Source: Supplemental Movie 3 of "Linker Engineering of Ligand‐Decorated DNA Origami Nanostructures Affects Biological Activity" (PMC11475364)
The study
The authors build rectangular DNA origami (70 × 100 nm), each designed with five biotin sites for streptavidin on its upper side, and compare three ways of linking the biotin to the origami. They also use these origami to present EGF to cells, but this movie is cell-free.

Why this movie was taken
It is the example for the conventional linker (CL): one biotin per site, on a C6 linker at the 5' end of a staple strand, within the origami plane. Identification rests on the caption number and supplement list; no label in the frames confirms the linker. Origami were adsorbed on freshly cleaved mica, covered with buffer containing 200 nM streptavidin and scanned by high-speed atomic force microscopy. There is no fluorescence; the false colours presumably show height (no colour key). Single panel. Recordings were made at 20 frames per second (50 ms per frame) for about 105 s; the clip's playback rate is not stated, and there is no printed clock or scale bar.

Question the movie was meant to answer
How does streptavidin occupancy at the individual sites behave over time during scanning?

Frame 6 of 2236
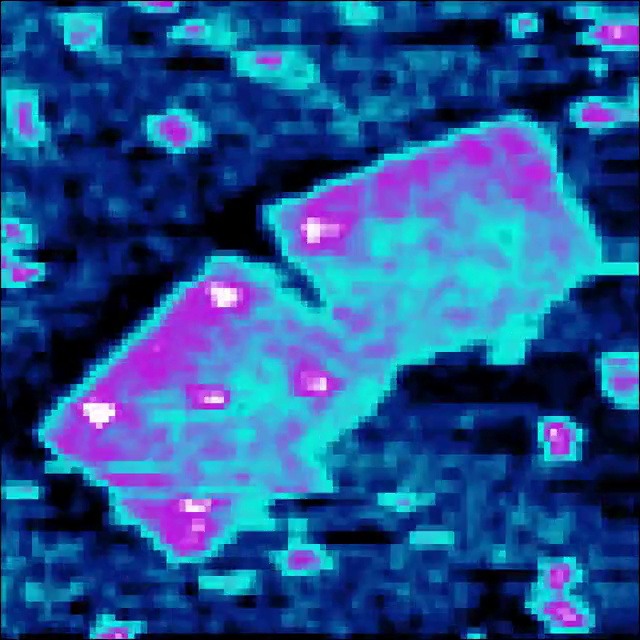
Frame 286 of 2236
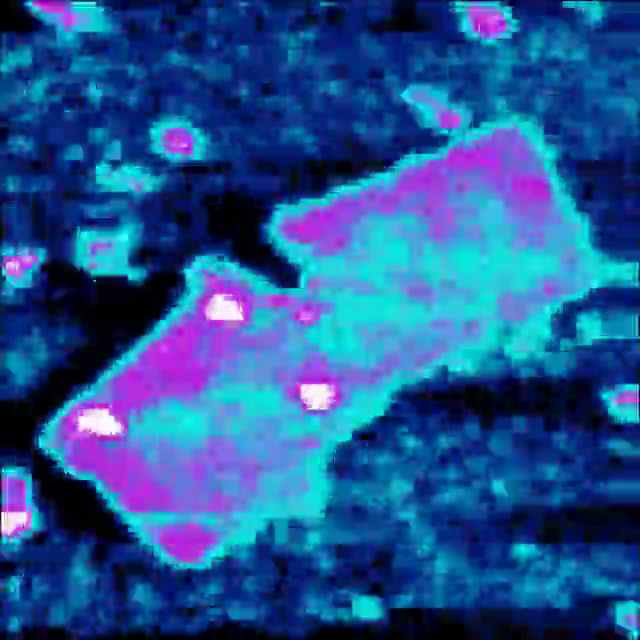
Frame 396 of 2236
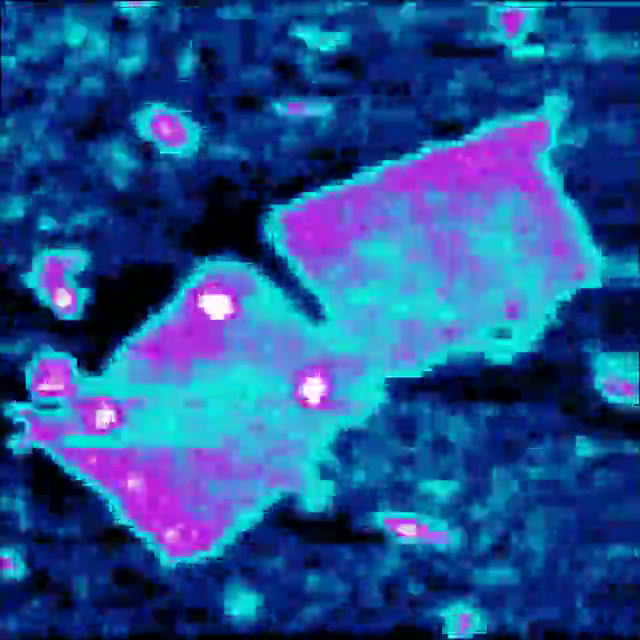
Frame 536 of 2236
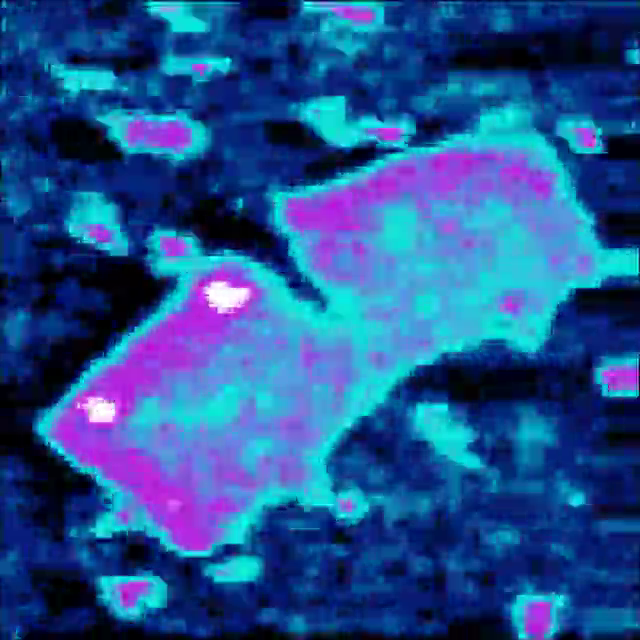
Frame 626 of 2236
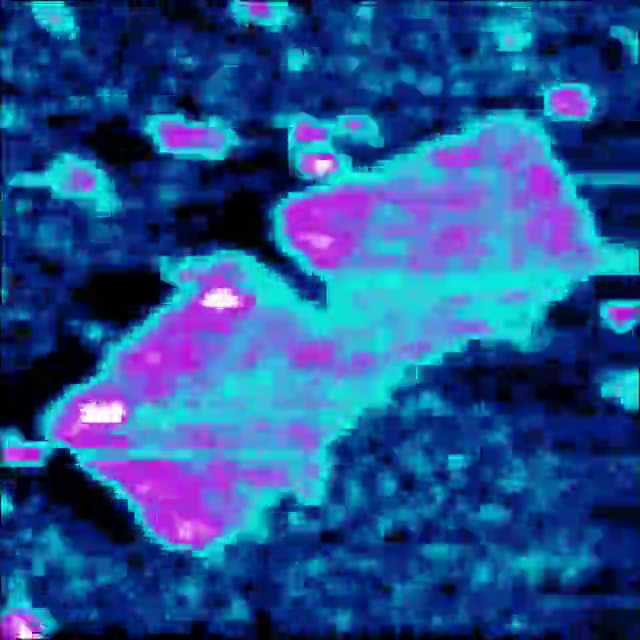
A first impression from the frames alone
Refilling may be too uniformly fast for simple capture from the pool. Seen (notes): all 23 vacancies at the two outer-edge sites end within about 0.8 s, and most late ones occupy a single sample. Established: reported on-rates cited in the notes imply mean waits of roughly 0.1 to 2 s at 200 nM. Inference: with no long tail among 23 events, refilling sits toward the fast end of that range. Two routes could speed it up: the displaced protein stays within reach and rebinds (streptavidin has four pockets and could roll or stay tethered), or protein moving on the mica and origami feeds the site by surface diffusion. Sampling may miss shorter vacancies, which would make the true mean faster still.

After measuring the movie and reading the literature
Short streptavidin gaps need no special refilling
At two binding sites on one DNA tile, all 22 losses of streptavidin were refilled within three images, which does not by itself rule out ordinary capture from solution, and the source paper already plots how long sites stay empty.

What cannot be tested here comes first. Whether the refilling protein is the one displaced or a new one is invisible, because all streptavidins look alike. No concentration series or washout at this time resolution exists in these files, and the true interval between images could not be fixed.

The brief vacancies are real. After drift correction, two edge sites on one CL origami are cleanly two-state and occupied about 97% of the time. All 22 of 22 complete vacancies end within three distinct images, and whole bumps vanish while the neighbouring site looks normal.

The step from "no long tail" to "too uniformly fast" is not supported. Random, memoryless refilling with the observed mean gives no vacancy above three images in 58% of simulations. That test is weak, since the mean comes from the same events. The sample was also selected: of five scorable sites, three empty and never refill.

The clock matters. Stage-one stills match stored frames up to three file frames away, while all stored frames differ, so each scan is held for about four file frames. The mean wait is then about 40 ms or about 0.15 s. Free solution at 200 nM gives about 0.11 s. One reading is modestly fast, the other ordinary. My attempt to choose was inconclusive.

Several measurements go against a single constant capture rate. Late vacancies are shorter than early ones at both sites (p = 0.004, unadjusted). The mid site refilled about half as fast before it was lost. In the SL movie, nominally the same 200 nM, 15 of 37 vacancies at the six cleaner sites last four or more images, against 0 of 22 here. One of five BL sites shows a few single-image vacancies. Mica particles are sparser in the SL movie, but linker and colour scale also differ, and no clear enrichment appears around refills.

The source paper already reports this quantity. Fig. 2F, Fig. S4 and Table S4 give CL t_off with median 0.25 s and outliers of tens of seconds, and the text credits excess streptavidin for rebinding. Kielar et al., the nearest other paper opened, read fluctuations the same way. Figs. S5 and S9 were read by caption only.

Verdict: brief vacancies confirmed at two sites; the 0.8 s figure depends on an uncertain clock; the special-route inference is not supported but not refuted. Capture from solution is favoured at about 55%, local return at about 20%.

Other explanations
1. Local return of the displaced protein (tethered, tilted, or rebinding through another pocket): about 20%. For: the short waits if images are 50 ms; late shortening; SL differs at the same nominal concentration. Against: the length distribution does not require it; a returning molecule cannot be told from a new one. Untested.

2. Feeding by protein moving on the mica: about 10%. For: bright mica blobs are denser in CL and BL (0.56 and 0.71 per 1000 mica pixels) than in SL (0.21), which refills slowest. Against: linker, colour scale and drift are confounded in three movies; blob density in the CL movie falls from 0.60 to 0.52 while vacancies shorten; no clear enrichment near sites at refill (left 0.058 against 0.038 base, SD 0.049; top 0.037 against 0.036).

3. Some single-image vacancies are imaging or displacement dropouts rather than loss: about 10%. For: 14 of 22 last one image; partial dips exist. Against: the neighbouring site and origami look normal and the states are well separated.

4. Site loss (tip removes the staple or biotin) at the 3 sites that never refill: likely for those sites, inferred, and compatible with the best explanation. The remaining 5% is none of these.

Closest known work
PMC11475364 (source, opened): nearest. Same quantity, t_off, over 158 CL positions. Left over here: the memoryless test and on-rate comparison for two sites, the early-late shortening, and the frame duplication. None is a new mechanism.

PMC7496922 (Kielar 2020, opened in passages): HS-AFM of streptavidin on DNA origami with excess protein. Same: tip-assisted loss, with fluctuations read as dissociation and binding of free protein from solution. Differs: slower scanning (7 s per frame by the source's Table S3); its example monodentate site empties at 250 s and stays empty for 350 s, while the fluctuating example is bidentate.

PMC6394990 (solution kinetics, opened in passages): at 200 nM streptavidin and 20 C, half-times of 77-79 ms for dye-labelled biotin; biotin on DNA duplex is biphasic. Differs: bulk solution, not an origami on mica.

No open paper showing local return of displaced streptavidin on origami turned up in four searches; a limited search.

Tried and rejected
- Narrower-than-random vacancy lengths: not found, low power.
- Alternating up and down scans, to fix the clock: even and odd correlations agree within error; inconclusive, since one-way scanning would look the same.
- Mica particles near a site before or during refill: no clear enrichment.
- Reading frames between stored frames: the viewer returns the nearest stored frame, so duplication was inferred by eye from stage-one stills.
- Explaining the early-late difference by pooling two sites: withdrawn, since it points the same way at each site.
- The bottom site could not be scored: not two-state.
- SL counts at a fixed threshold were inflated by low contrast and repeated with hysteresis. Two low-contrast SL sites stay unreliable; in the six cleaner SL sites 15 of 37 vacancies still last 4 or more images, against 0 of 22 at the two CL sites.
- Not run: concentration series, washout, labelled second protein (need new experiments).

